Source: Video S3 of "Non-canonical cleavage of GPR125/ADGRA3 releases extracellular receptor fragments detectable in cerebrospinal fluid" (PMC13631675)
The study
The authors express tagged human GPR125, an adhesion G protein-coupled receptor, in cultured cells and study how the receptor is processed and where its parts are located.

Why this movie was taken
To follow two parts of the receptor from the cell surface without permeabilising cells. HEK293T cells transiently express human GPR125 with a FLAG tag at the extracellular N-terminus and an α-bungarotoxin binding site in extracellular loop 2 of the membrane-spanning part. Live cells were stained on ice with α-bungarotoxin Alexa 488 (loop 2), anti-FLAG plus Alexa 568 secondary (N-terminus) and Hoechst (nuclei), then washed. Single merged panel; colours are not stated for the movie, but presumably cyan is loop 2, red is FLAG, blue is nuclei, and white is overlap. Spinning-disk confocal, 63x. Imaging starts at room temperature, then the chamber is warmed to 37°C. The related figure covers 0 to 39 min; the movie's interval is not given. Scale bar probably 10 µm, as in that figure.

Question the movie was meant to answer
Where are the two labels over time after warming, and how do their positions compare?

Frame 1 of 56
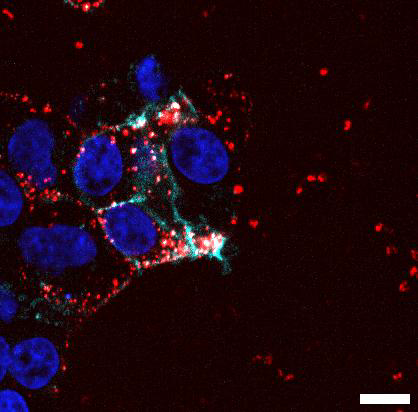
GPR125 is an adhesion GPCR: a large extracellular N-terminal region containing a GAIN domain, attached to a seven-helix membrane-spanning part. In many adhesion GPCRs the GAIN domain cuts itself, leaving two fragments that usually stay together noncovalently. GPR125 has a non-canonical cleavage site, and whether it is cut there is still unproven (PMC12059339). The same paper cites earlier work in which the receptor is endocytosed constitutively, through clathrin. Here bungarotoxin reports loop 2 and anti-FLAG reports the N-terminus. Because both were applied to intact cells on ice, they should mark only receptor that was at the surface. Warming restores membrane traffic and tests whether the two parts travel together or separate.

The two parts already differ in pattern but overlap strongly. Loop 2 label runs as continuous lines along contacts of a few expressing cells, with little FLAG between puncta. Those lines may hold membrane-spanning parts that had already lost the N-terminus, or two-layer antibodies may have drawn FLAG into patches. The N-terminus is mostly punctate, crowded beside nuclei and in a protruding corner, which a loop 2 line divides into two probably abutting cells. Outside the crowded corner, about three quarters of FLAG puncta in the expressing cells coincide with loop 2, against about two fifths expected by chance. These puncta may be early endosomes formed at room temperature or surface clusters; one optical section cannot decide. FLAG-only spots outside the cells could be released N-terminal fragment, membrane remnants or antibody aggregates.

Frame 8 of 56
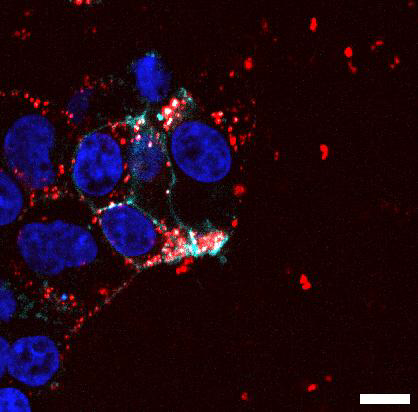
The expressing cells still hold loop 2 label at their surface, while double-labelled puncta shift and regroup beneath it. In the protruding corner, FLAG puncta pack into a denser, finer-grained mass, many still overlapping loop 2, and the cluster above the large nucleus rearranges from frame to frame. This mobility favours endosomes carrying both receptor parts over fixed surface clusters, though it is not proof. Fine loop 2-lined projections beyond the corner's free end, which carry almost no FLAG, dwindle. They may be retracting, or the optical section may be leaving the substrate.

Loop 2 along the contact beside the central cell drops by about a third and the surrounding haze thins, perhaps through endocytosis or membrane flattening. The central nucleus also becomes clearer, so a focus shift could explain this and the loss of puncta over it.

One small spot beside the upper cluster stays rich in loop 2 and poor in FLAG from frame 2 through frame 8, so the labels do not match everywhere. Nearly all FLAG spots in the open medium change position completely between frames, so they are drifting, probably antibody aggregates or shed material.

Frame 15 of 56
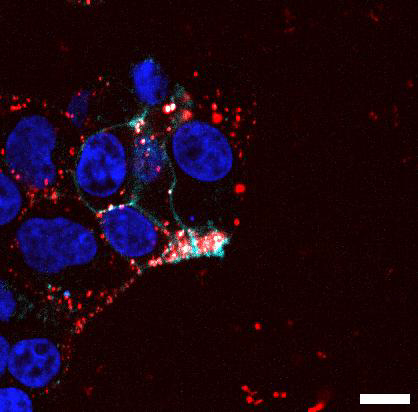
Receptor that has left the surface is probably being sorted through a moving, merging endosomal system, while a plasma-membrane pool stays put. Above the large nucleus, the crowded double-labelled puncta resolve into two bright ones beside a diffuse FLAG patch. The loop 2-rich, FLAG-poor spot there lasts to frame 11, then comes up against a double-labelled punctum at frame 12 and can no longer be told apart from it. This may be joining or docking, or merely overlap; it is not separation. Farther along that cell's edge, several FLAG puncta gather into one larger body, and small loop 2-rich spots with little FLAG appear beside it around frames 13–14. In the corner, the fine mass coarsens into larger, more distinct puncta, many carrying both labels, which suggests the two parts often travel together.

Loop 2 still lines the contacts and corner edge, so surface receptor is not exhausted, and the contact thinning noted earlier has not progressed. One double-labelled punctum stays fixed on the contact beside the large cell, more like a surface cluster or a docked endosome than a freely moving one. FLAG-rich puncta without visible loop 2 still leave fragment separation unresolved.

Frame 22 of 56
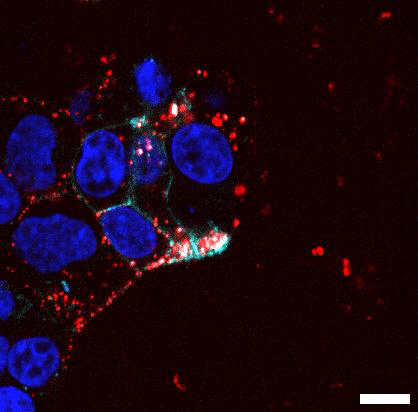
The cells appear to be moving double-labelled receptor inward and gathering it into fewer, larger endosomes. At the junction above the central cell, a short chain of puncta leads toward the nucleus. The junction then loses most of its FLAG but keeps loop 2, while a few bright puncta carrying both labels collect over the nucleus and stay there. Endocytosis from the junction would explain this, though individual puncta cannot be traced across every frame. The two bright puncta above the large nucleus join into one elongated body and stay joined, consistent with fusion or tight docking.

The contact below the central cell also loses its bright puncta and keeps a loop 2 line, so clustered receptor leaves while some membrane-spanning part remains. A loop 2-rich, FLAG-poor spot returns beside the FLAG body at the large cell's edge in frames 18–20, so such spots recur there. It may carry membrane-spanning part alone, or receptor poorly reached by antibody.

The fixed punctum beside the large cell dims only at the end, together with its contact. A nucleus above the large one is just becoming visible, so a focus change is likely.

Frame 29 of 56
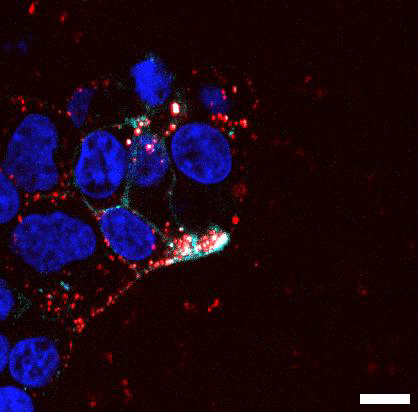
Endosome-like bodies carrying both receptor parts keep clustering, while the plasma membrane holds its loop 2 pool. The puncta over the central nucleus draw together into one compact group, still double-labelled. Beside that nucleus, where a FLAG-rich spot sat before, a bright double-labelled punctum appears and stays. The junction above regains several double-labelled puncta, which end as a short chain reaching toward the nucleus. This suggests inward transport is repeated or continuous, although no single punctum can be followed from membrane to cluster.

At the corner's tip, both labels become concentrated in a solid, rounded cap with a loop 2-only fringe, where separate FLAG puncta and a thin loop 2 rim sat before. Folded membrane or crowded endosomes could build such a cap.

The elongated body above the large nucleus persists as the diffuse FLAG beside it fades. A loop 2-rich, FLAG-poor spot again appears at that cell's edge and lasts from about frame 25 to 29. It is a candidate for separated parts, though uneven antibody labelling could also explain it.

A FLAG spot fixed beside the large cell blurs into a faint ring as the nucleus above comes into view, so the focal plane is moving and some disappearances may be focal.

Correction: the larger FLAG body along that edge resolves into separate puncta again, so it was probably a loose cluster rather than a fused endosome.

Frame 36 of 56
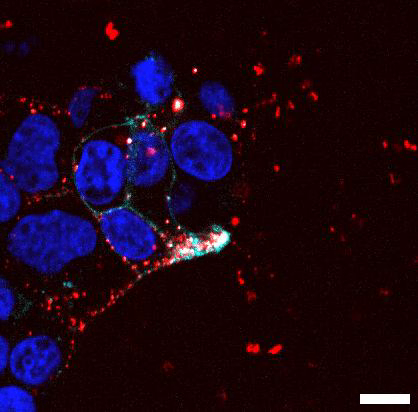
Double-labelled receptor keeps concentrating into a few compact bodies, while loop 2 label persists along the contacts, so internalised and surface pools coexist. The elongated body above the large nucleus rounds up, which strengthens the case for fusion. Its FLAG footprint stays about twice as wide as its loop 2 core, as it was before rounding; since FLAG is near the display ceiling, the halo need not mean internal sorting. The junction above the central cell again loses most of its puncta but keeps its loop 2 patch. Beside that nucleus, a FLAG-rich body with some loop 2 twice comes close to the lasting double-labelled punctum, and each time fades to a blurred FLAG patch. That looks like passing through the focal plane rather than fusing.

The compact group over the central nucleus becomes one FLAG-dominated spot as loop 2 fades. This could be the two parts being sorted apart, but bleaching or defocus could also explain it, especially since a dim nucleus below the large one becomes clearer. The loop 2-rich spot at the large cell's edge remains FLAG-poor among the moving puncta until about frame 35, then disappears from view. Together with its recurrence, that makes it the best, though small, candidate for separated parts.

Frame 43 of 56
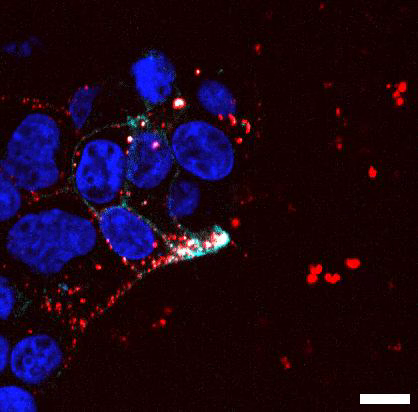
The cells mostly hold internalised receptor in the compact bodies already formed, with both parts still together. The body above the large nucleus stays double-labelled, and its loop 2 signal now fills more of the FLAG halo, while the lasting punctum beside the central nucleus keeps both labels with little change. Over that nucleus, the FLAG-dominated spot shifts slightly and again shows a paler, double-labelled core, so its earlier loss of loop 2 no longer supports lasting separation or simple bleaching.

At the large cell's edge, FLAG puncta regroup and a small loop 2-rich spot reappears among them, ending beside a curved FLAG body. This could be uneven sorting within an endosome cluster, but motion between channel exposures, if they were sequential, could also offset the labels.

The corner keeps its solid double-labelled tip with a loop 2-only fringe, and coarse FLAG puncta behind it, so neither part has left the tip. Loop 2 along the large cell's contact fades as the nucleus beneath it sharpens, so a focus shift is likelier than loss of surface receptor.

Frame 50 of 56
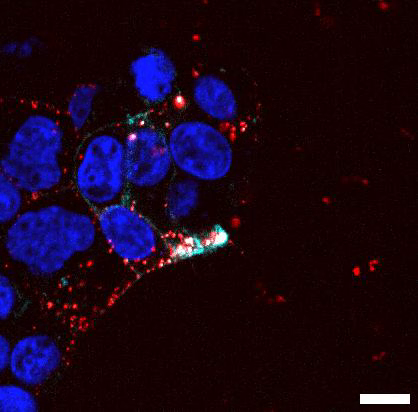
The cells are still shifting their internalised receptor among compact bodies, with no sign that the two parts go to separate places. Over the central nucleus, the double-labelled body dims, briefly recovers its FLAG, then fades to a broad, faint FLAG patch, while the lasting punctum at that nucleus's edge stays bright. The brief recovery and the sharp neighbour suggest the body moved out of the focal plane rather than being broken down; the missing loop 2 may simply be too weak to see. The body above the large nucleus keeps its loop 2 core, now off-centre within the FLAG halo.

At the large cell's edge, the curved FLAG body resolves into puncta, some with double-labelled centres, so it too was probably a loose cluster.

Along the corner's trailing margin, FLAG puncta thin out while the compact double-labelled tip persists with its loop 2-only fringe, perhaps through inward movement. One FLAG-only spot beside that tip, in place since early in the movie, stays fixed but dims and blurs, unlike the drifting material. It is probably attached to substrate or a thin cell process and is slipping out of focus; its origin remains unclear.

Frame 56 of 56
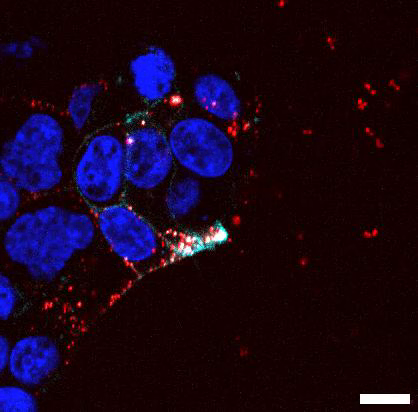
The cells end with receptor in two pools: mobile endosome-like bodies that usually carry both parts, and a plasma-membrane pool still marked by loop 2 along the contacts, the junction patch and the corner's rim. The body above the large nucleus loses much of its bright loop 2 core for several frames, then regains it. Lasting separation of the two parts cannot explain that; rotation, internal rearrangement or movement through the focal plane could.

The faint FLAG patch over the central nucleus disappears, while the punctum at that nucleus's edge keeps both labels. Over the nucleus above the large one, several FLAG puncta appear late, one finally with a paler, probably double-labelled centre. They may have moved in from the nearby edge cluster, most likely through cytoplasm above or below the nucleus rather than inside it.

Overall, the movie favours shared endocytosis and trafficking, but FLAG-only puncta leave some fragment separation possible.

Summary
In many adhesion GPCRs the N-terminal region and membrane-spanning part remain associated after GAIN-domain cleavage; for GPR125, cleavage at its non-canonical site is still unproven (PMC12059339). Labelling intact cells on ice should mark only surface receptor, and warming lets it be trafficked. The movie gives neither frame interval nor warming point, so I use frame numbers.

At frame 1, loop 2 lined cell contacts, while FLAG was mostly punctate, with about three quarters of its puncta in the expressing cells on loop 2. By frame 15, the crowd above the large nucleus had resolved into two bright double-labelled puncta beside diffuse FLAG. Soon afterwards these became one body, which persisted to frame 56, consistent with endosome fusion or tight docking. Double-labelled puncta also gathered over and beside the central nucleus by frame 29; one at its edge remained at frame 56. Junction puncta repeatedly came and went, suggesting but not proving continued endocytosis. Contact loop 2 became thinner and fainter but persisted, and the corner tip condensed into a strongly double-labelled cap by frames 22–29. The focal plane moved: new nuclei came into view from about frame 20, while a fixed FLAG spot blurred into a ring. Some losses are therefore probably focal.

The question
Partly answered. After imaging begins, both labels occur in mobile, probably endosomal bodies. Outside the corner, visible FLAG puncta in the expressing cells fall by almost half, but the share coinciding with loop 2 stays near 75% throughout, against 30–40% expected by chance. The reverse share, loop 2 spots with FLAG, declines only slightly, from about 65% to 57%. This favours shared trafficking and shows no broad, progressive separation at this resolution. Larger Video S6 gives the same steady picture. The distributions are still not identical: loop 2 dominates contacts throughout, and many puncta along margins of weakly labelled cells show only FLAG. Those differences predate any visible redistribution. Receptor cleaved before staining, antibody patching or unequal brightness could produce them. The body above the large nucleus loses most of its loop 2 core in frames 52–55 and then regains it, so a single late frame could be misread as separation. The movie cannot establish molecular association, endosome identity, or what happened specifically at 37°C.

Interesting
1. The corner tip keeps both labels in a dense cap (frames 29–56). Over the whole movie the corner loses only about 30% of each label, while the rest of the expressing cells loses about two thirds of each. Uniform bleaching would not predict such a difference, although display saturation exaggerates it. The tip may retain receptor, folded membrane may concentrate it, or focus may favour it. Test with z-stacks, a membrane dye and photobleaching recovery.

2. Small loop 2-rich, FLAG-poor spots recur among FLAG puncta at the large cell's edge (notably frames 13–14, 18–20, 25–35 and 39–43). They are the best candidates for separated membrane-spanning part, but uneven antibody labelling or motion between exposures could produce them, and identity between appearances is uncertain. Test with simultaneous two-channel imaging, directly labelled monovalent anti-FLAG and a cleavage mutant.

3. FLAG puncta line the free margin of neighbouring cells with little visible loop 2 (frames 1–56). These cells may express little receptor, or may have captured shed N-terminus or antibody aggregates, which drift abundantly in the medium. The pattern is clear; its origin is not. Mix marked untransfected cells with expressing cells, and include secondary-only and cleavage-mutant controls.

